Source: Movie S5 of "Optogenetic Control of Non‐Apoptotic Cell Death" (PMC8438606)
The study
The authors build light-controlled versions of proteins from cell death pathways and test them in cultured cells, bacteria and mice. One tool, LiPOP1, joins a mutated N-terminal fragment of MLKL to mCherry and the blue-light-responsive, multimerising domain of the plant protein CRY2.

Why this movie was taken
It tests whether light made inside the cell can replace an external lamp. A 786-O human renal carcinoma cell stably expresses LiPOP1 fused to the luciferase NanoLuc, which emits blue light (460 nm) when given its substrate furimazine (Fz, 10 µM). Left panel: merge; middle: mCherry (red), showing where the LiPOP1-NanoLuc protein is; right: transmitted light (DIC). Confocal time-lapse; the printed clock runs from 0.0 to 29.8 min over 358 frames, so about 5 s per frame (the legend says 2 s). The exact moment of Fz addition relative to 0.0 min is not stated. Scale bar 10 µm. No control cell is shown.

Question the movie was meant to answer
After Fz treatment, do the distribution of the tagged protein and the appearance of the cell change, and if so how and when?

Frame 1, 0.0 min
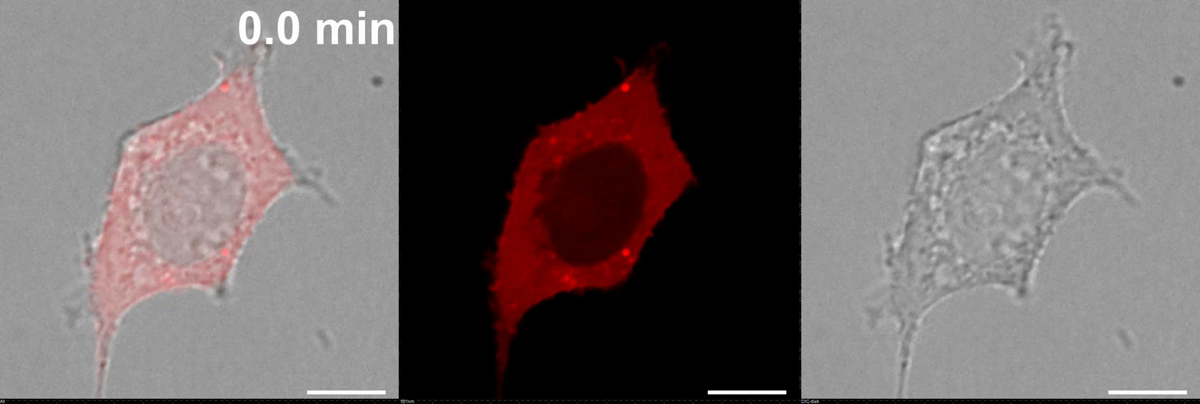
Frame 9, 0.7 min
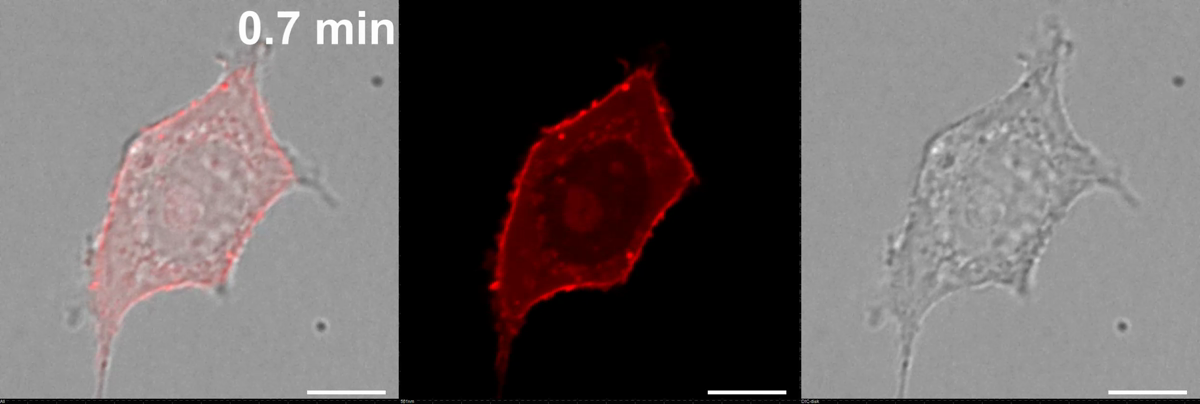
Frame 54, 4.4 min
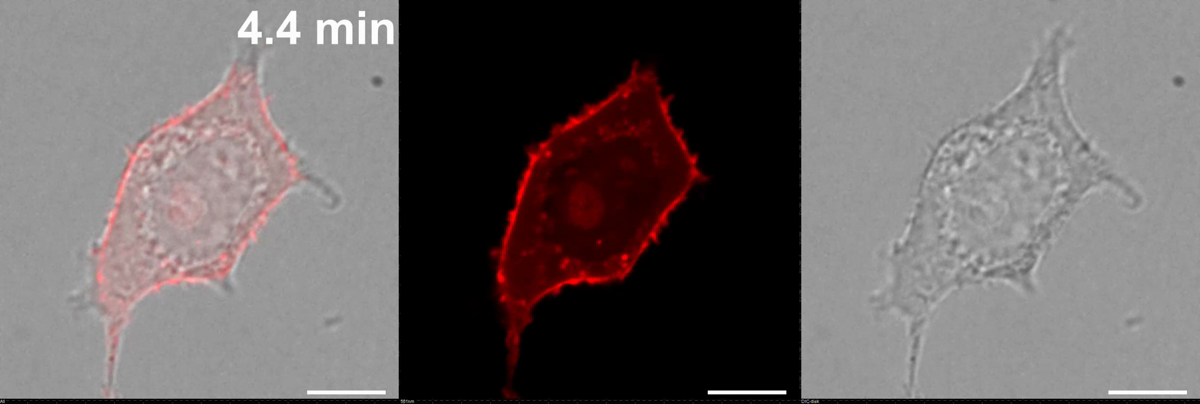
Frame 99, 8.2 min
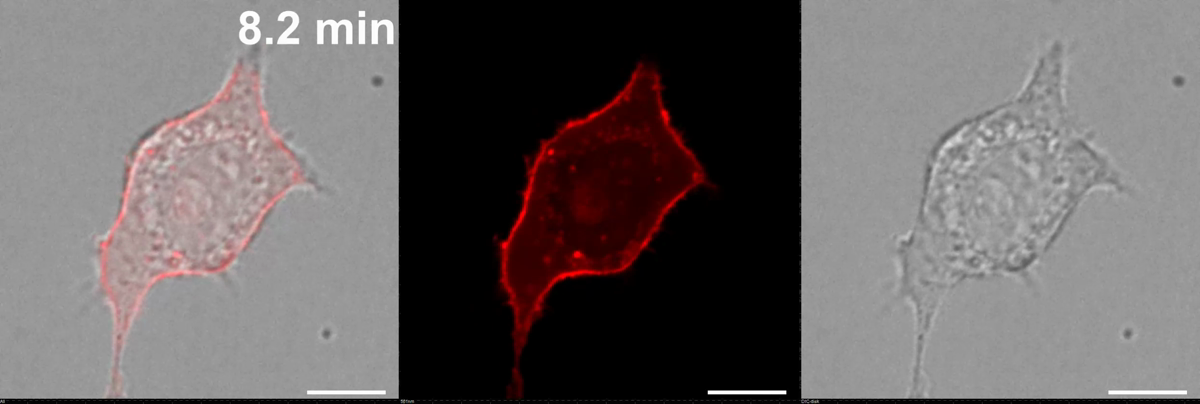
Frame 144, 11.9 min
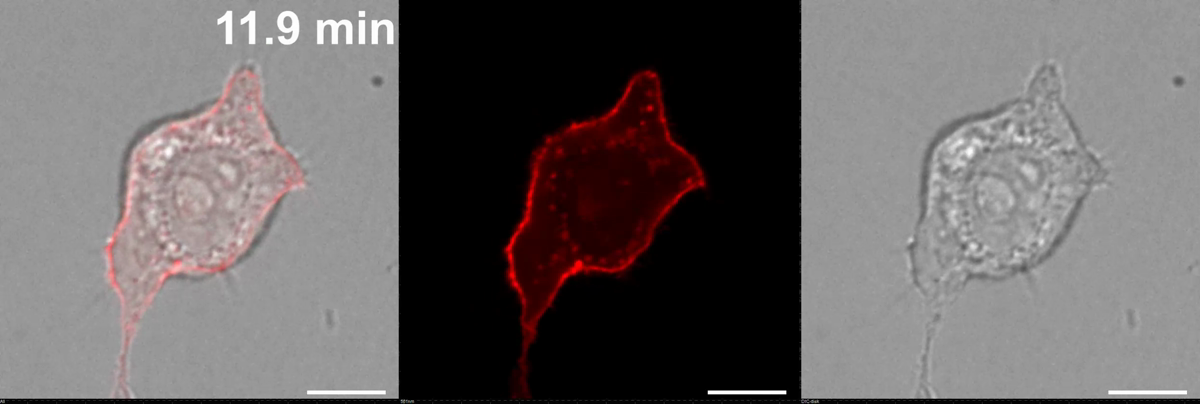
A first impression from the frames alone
A nucleolus-like pool appears together with membrane recruitment, then disappears by the first blebs although the structure remains. Seen: the nucleus is almost uniformly dark at 0.0 min. By 0.7 min one large and one smaller round body stand out. Their signal weakens by about 8 min and is essentially gone by 13.1-13.6 min, yet the same large structure stays visible, and even clearer, in DIC. So the nucleolus-like body itself is not lost. The background does not predict any nuclear target. Inference: light-driven clustering may increase binding of basic MLKL surfaces to nucleolar RNA. The later loss could reflect export, competition from the plasma membrane, an ionic change that weakens RNA binding, or bleaching of a small pool. Because DIC covers a thicker slice than confocal mCherry, a focus shift remains possible.

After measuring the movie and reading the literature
Death protein briefly fills nucleoli before membrane blebs
In the one kidney cancer cell filmed, a light-activated pore-forming death protein went not only to the cell surface but also into nucleolus-like bodies within a minute, then faded from them over about ten minutes while the bodies stayed visible; three cells of other types that could be judged did not do this.

This rests on one cell. No 786-O control without furimazine, without MLKL, or with a nucleolar marker is available, and the one available test of generality failed: none of three clearly assessable LiPOP1 cells of other types filled its nucleoli (one HeLa; two B16). Two more HeLa cells, in Fig S3g, are ambiguous.

What is seen is nevertheless clear. A light-switchable fragment of the necroptosis protein MLKL leaves the cytosol for the plasma membrane, and red signal simultaneously rises in one large and one small nuclear body that coincide with nucleolus-like structures in DIC. The large body climbs from 57.7 to 89.6 display units by 2.5 min while nucleoplasm slips from 48 to 44. The time constant, 0.54 min, lies between cytosolic loss (0.24) and rim gain (0.81). An absolute rise excludes simple unmasking by falling haze. The first reader's wording needs two corrections: a faint body exists at time zero (ratio 1.20), and about 37% of the excess remains at 12.0 min, when blebbing is about to start.

The excess falls to half by 10.2 min and below 20% by 13.8 min. From 2.5 to 13.6 min it drops 76%, against 33% for whole-cell red, so uniform bleaching is insufficient. The body persists and sharpens in DIC, and the red dims without broadening, which argues against defocus. Against my reading, the cell rounds and the red body narrows somewhat late, as a shifted optical section might produce. Real departure is therefore favoured, not shown. Whether the gain came from nucleoplasm or by import is undecided: the nuclear mean rises from 50.4 to 55.5.

The cause is untested. A plausible mechanism is avidity of oligomers for an acidic nucleolar ligand. LiPOP1 binds PIP2/PIP3 species only in light, and a basic patch in EBP1 serves both phosphoinositides and nucleolar targeting. Yet the same fusion leaves B16 nucleoli dark, so neither NanoLuc, furimazine nor clustered MLKL suffices. Clustered CRY2-RIPK1 also stays out of nucleoli in one HeLa cell, but that is not a matched control.

The paper prints the body at 2 min in Fig 3b and its absence at 15 min; the passages I retrieved do not mention it. The nearest opened paper, PMC9709077, reports the same membrane recruitment and, in the passages returned, no nucleolar signal. What remains new is one transient, unremarked nucleolar event, of modest interest until repeated in 786-O.

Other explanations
(1) Focus or rounding. For: DIC contrast rises 2.8 to 4.4 as the cell rounds, so geometry changed; the half-height radius of the red body, read from the profiles, shrinks somewhat late (roughly 18 to 14 px), as a section nearer the body's edge would give; no z-stack. Against: the rise comes in the first minute with little shape change; the body dims without broadening and gets sharper in DIC; both bodies fade. Under 10% for the rise, about 25% for the loss.
(2) Bleaching. For: whole-cell red falls 33%; a trapped pool could bleach faster than a refilled rim. Against: excess falls 76%. About 15% as main cause of the loss; cannot cause the rise.
(3) Unmasking of a pre-existing pool as cytosolic haze falls. For: ratio 1.20 at time 0. Against: absolute rise 57.7 to 89.6. Can add to the ratio only.
(4) Fz, its product or NanoLuc light in the red channel. For: no no-Fz 786-O cell. Against: B16 cells with the same fusion and Fz keep dark nucleoli; mCh-CRY2 + Fz images show no obvious nucleolar gain (low resolution). About 5%.
(5) CRY2/NanoLuc clustering without MLKL. Against: Movie 1 and Fig S3e puncta, neither in a matched 786-O cell at nuclear resolution. About 15%.
(6) Net import or redistribution within the nucleus: undecided. Whole nuclear ellipse rises 50.4 to 55.5, non-nucleolar mean stays near 49-48, median nucleoplasm disc falls 48 to 44.

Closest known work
Nearest: PMC9709077 (opened by search terms): light-activated MLKL-CRY2olig, compared with LiPOP1. Same: fast membrane recruitment (t1/2 2.6 s). Differs: no nucleolar passage returned; nuclear hits concern PI staining. 
PMC11967802 (opened by terms): optoMLKL; MLKL entering the nucleus cited as background only. 
PMC6123744 (opened by terms; abstract): MLKL shuttles and oligomerises in the nucleus in TNF necroptosis; no nucleolar report returned; natural, slower pathway. 
PMC4941749 (opened by terms): EBP1 polybasic patch gives phosphoinositide binding and nucleolar localisation; different protein, not shown as transient. 
Not opened, abstracts only: PMC8255942 (nuclear PIP3 interactome enriched in nucleolar proteins), PMC9603387 (Rad17 to nucleolus on UV through a basic domain). 
Left as new: transient capture of an MLKL fragment at nucleolus-like bodies, in one cell. The papers were read by search terms, not in full, so absence is not proven.

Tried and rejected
Display rescaling or splices: total red falls without a jump after the first few frames. Misregistration: panel offset measured, red tracks DIC. Unmasking alone: rejected by the absolute rise. Generalisation: 0 of 3 assessable cells of other types. In Movie 4 the ratio 0.26 at frame 1 reads 0.28-0.39 at later frames to frame 40, a small and noisy upward change already present at frame 2 (0.34); 0.52 at frame 45 comes from falling nucleoplasm, not a nucleolar gain. The central Movie 4 cell shows no clear filling but has bright puncta, so it was not counted. Movie 3: no nucleus visible. Mass balance within the nucleus: inconclusive.

